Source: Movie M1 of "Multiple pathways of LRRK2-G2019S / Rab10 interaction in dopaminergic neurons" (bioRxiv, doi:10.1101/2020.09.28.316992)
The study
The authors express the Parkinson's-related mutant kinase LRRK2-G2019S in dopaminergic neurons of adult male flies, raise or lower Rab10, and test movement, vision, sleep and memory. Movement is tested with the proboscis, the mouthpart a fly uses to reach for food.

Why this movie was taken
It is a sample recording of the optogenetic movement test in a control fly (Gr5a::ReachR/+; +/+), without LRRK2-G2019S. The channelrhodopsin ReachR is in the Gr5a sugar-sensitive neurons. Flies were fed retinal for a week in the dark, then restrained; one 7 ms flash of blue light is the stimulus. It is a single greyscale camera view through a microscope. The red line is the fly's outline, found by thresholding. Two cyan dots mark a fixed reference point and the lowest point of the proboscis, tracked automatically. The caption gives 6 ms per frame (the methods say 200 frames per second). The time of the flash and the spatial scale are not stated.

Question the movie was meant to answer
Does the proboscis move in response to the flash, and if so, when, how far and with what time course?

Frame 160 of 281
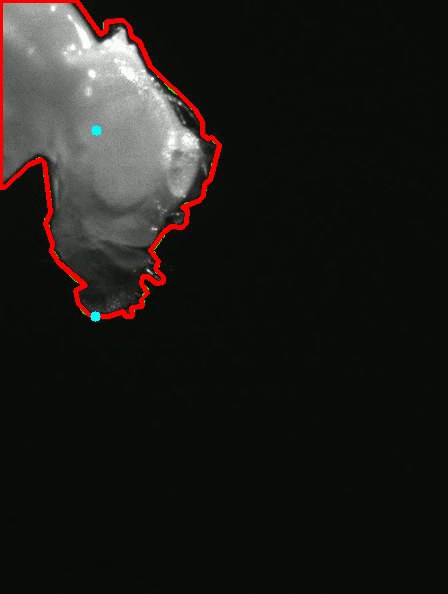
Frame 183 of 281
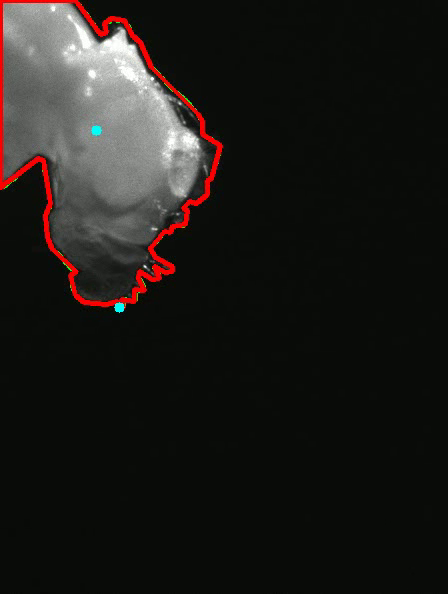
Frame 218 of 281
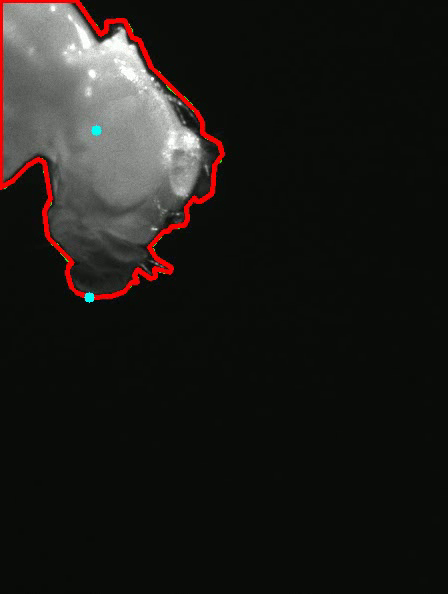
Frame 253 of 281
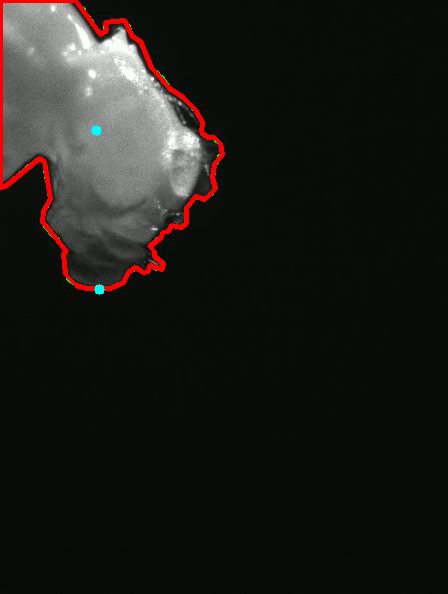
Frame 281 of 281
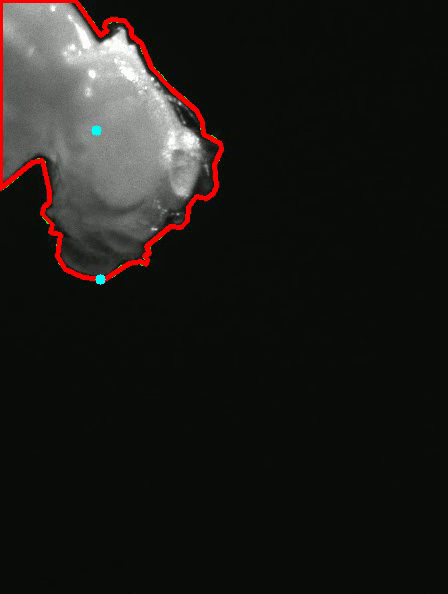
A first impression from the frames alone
Withdrawal speeds up near the end instead of tailing off. Seen: after the fast early return, the tip's downward displacement shrinks ever more slowly until about frame 249, then faster. It rises by roughly a twentieth of an eye height over frames 217-249, but about a tenth over frames 249-281, although less displacement is left to recover. Over the same number of frames the tip loses about a fifth of its remaining displacement, then nearly half. The rear notch also climbs quickly between frames 257 and 273. Established: passive elastic return, or fading drive with a single decay, should slow as it nears rest. Inference: a second process probably starts about 0.85-1.0 s after the flash. It could be active rostrum retractors or haustellum flexors, a sudden end of residual protractor tone, or a mechanical snap as the joint folds home. The summary mentions the speed-up only as slight.

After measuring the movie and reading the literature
Fly mouthpart withdrawal speeds up near the end
In the one fly filmed, the mouthpart's slow pull-back after a light flash roughly doubles in speed about one second after the flash instead of tailing off, but the movie cannot show whether a muscle, a loss of holding force or joint mechanics causes it.

This rests on one withdrawal in one fly, with no second movie, no muscle recording and no silencing. The movement is measured; its cause is untested.

The fly extends its proboscis after the flash at frames 80-81, is fully out near frame 127 and withdraws for the rest of the movie without reaching rest. The claim is that withdrawal quickens at the end. It does. The authors' tip marker recovers 7 px over frames 217-249 and 11 px over frames 249-281, which is 22% and then 44% of what was left.

That marker depends on a threshold, so I tracked natural texture with the overlay masked. In 4 of 6 landmarks (ridge, fold and lower edge of the labellum and haustellum, and a palp-like wedge) the speed rises 2.0 to 3.1 times. The head is still, and an injected movement is recovered. Two landmarks speak against a whole-proboscis change: the left rostrum wall rises only 1.19-fold and is poorly tracked, and the upper palp edge loses its rise when one step is removed. 

That step, shared by all landmarks at frames 269-270, may be a dropped frame. Removing it lowers the four ratios to 1.67-2.63 and the tip to 1.57, but a break still beats every slowing exponential tried. The break lies at frames 246-256, about 0.83-1.06 s after the flash given both frame times. Earlier withdrawal is uneven too, nearly pausing at frames 159-169, so this is one of several speed changes.

A simple linear relaxation cannot speed up as it nears rest, so it fails for this trial. A change in drive is my best explanation. Flies have a rostrum retractor motor neuron, mn1, and haustellum flexors, mn3, and active termination has been suggested. But silencing a line including MN1 did not significantly impair retraction, and a sudden loss of extensor tone would look the same. Folding of soft cuticle past a stiff position also remains, since the fast phase coincides with the fold closing and parts then slow. On extension the tip showed no snap at the same height, a weak test. I judge neural change about 0.6 and mechanics about 0.3.

The paper does not report it: Fig. 2Aiii ends at 0.6 s, and the text and supplement passages describe extension. The nearest opened paper, PMC7316511, names the muscles but gives no speed phases in the passages read. What is left as new is a modest kinematic detail in one trial.

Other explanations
1. Mechanical snap or position-dependent folding of soft cuticle. For: the quick phase coincides with the fold closing over the labellum and the bristles being lost from the outline; fold and lower labellum then slow. Against: fast motion lasts 12 or more frames; on extension the tip passed the same height (284-290 px) with smoothly rising speed and no local feature, a weak test because drive differs and only 4 frames are available. Torque against angle untested. About 0.3.
2. Threshold-outline artefact. For: the lowest point switches sides before frame 195 and the outline loses bristles. Against: outline-free landmarks show a larger effect than the tip. About 0.01.
3. Dropped frames or changed time base. For: common step at 269-270, which accounts for part of the effect; jumps at 111, 125 and 147; caption 6 ms v Methods 200 fps. Against: speed is up before 269; without the step the ratios are still unequal (1.67 to 2.63), whereas a time-base change multiplies all alike. No clock in the movie to settle it. As the main cause, about 0.05.
4. Projection of a steady out-of-plane turn. For: one camera. Against: in-plane rotation and translation both quicken, head still. About 0.04.
5. Simple first-order passive return or single decaying drive acting linearly: rejected for this one trial. One decaying drive acting through a non-linear joint is not rejected; it belongs to rival 1.

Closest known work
Nearest: PMC7316511 (opened, passages; eLife 2020): same joints, mn1 retracts the rostrum and mn3 flexes the haustellum. Differs: no withdrawal time course or late speed-up in the passages read.
PMC5315463 (opened, passages; Schwarz et al. 2017): order and timing of extension steps; MN1 likely retracts; active termination suggested; silencing result negative. Differs: no speed phases of withdrawal in the passages read.
PMC5715132 (opened, passages; 2017 LRRK2 PER paper): 200 fps eye-to-tip traces, PER duration and tremor. Differs: returned passages give no late phase; its Fig. 4 traces could not be viewed, so they might show one.
PMC12324252 (search abstract only): leg passive torque is close to a linear spring; another appendage.
Seven searches of an allowed ten found no two-speed withdrawal; papers outside open PMC were not searched. Left as new: the late speed-up in one recorded withdrawal.

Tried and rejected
Duplicate frames: none. Brightness/flicker as a clock: no usable signal. Outline artefact and whole-head motion: rejected. Template choice: no qualitative effect. Uniform time-base change: disfavoured by unequal ratios. Removing the 269-270 step: shrinks the effect in the tip and all four main landmarks and abolishes it in the upper palp edge. Position test on extension: no snap-like feature, but weak. "Slows steadily until 249" is too simple: tip speeds in px/frame are 0.97 (147-159), 0.13 (159-169), 0.43 (169-183), 0.19 (193-217), 0.22, 0.18, then 0.33-0.37, so the late rise is one of several changes; the tip is less reliable before 195.

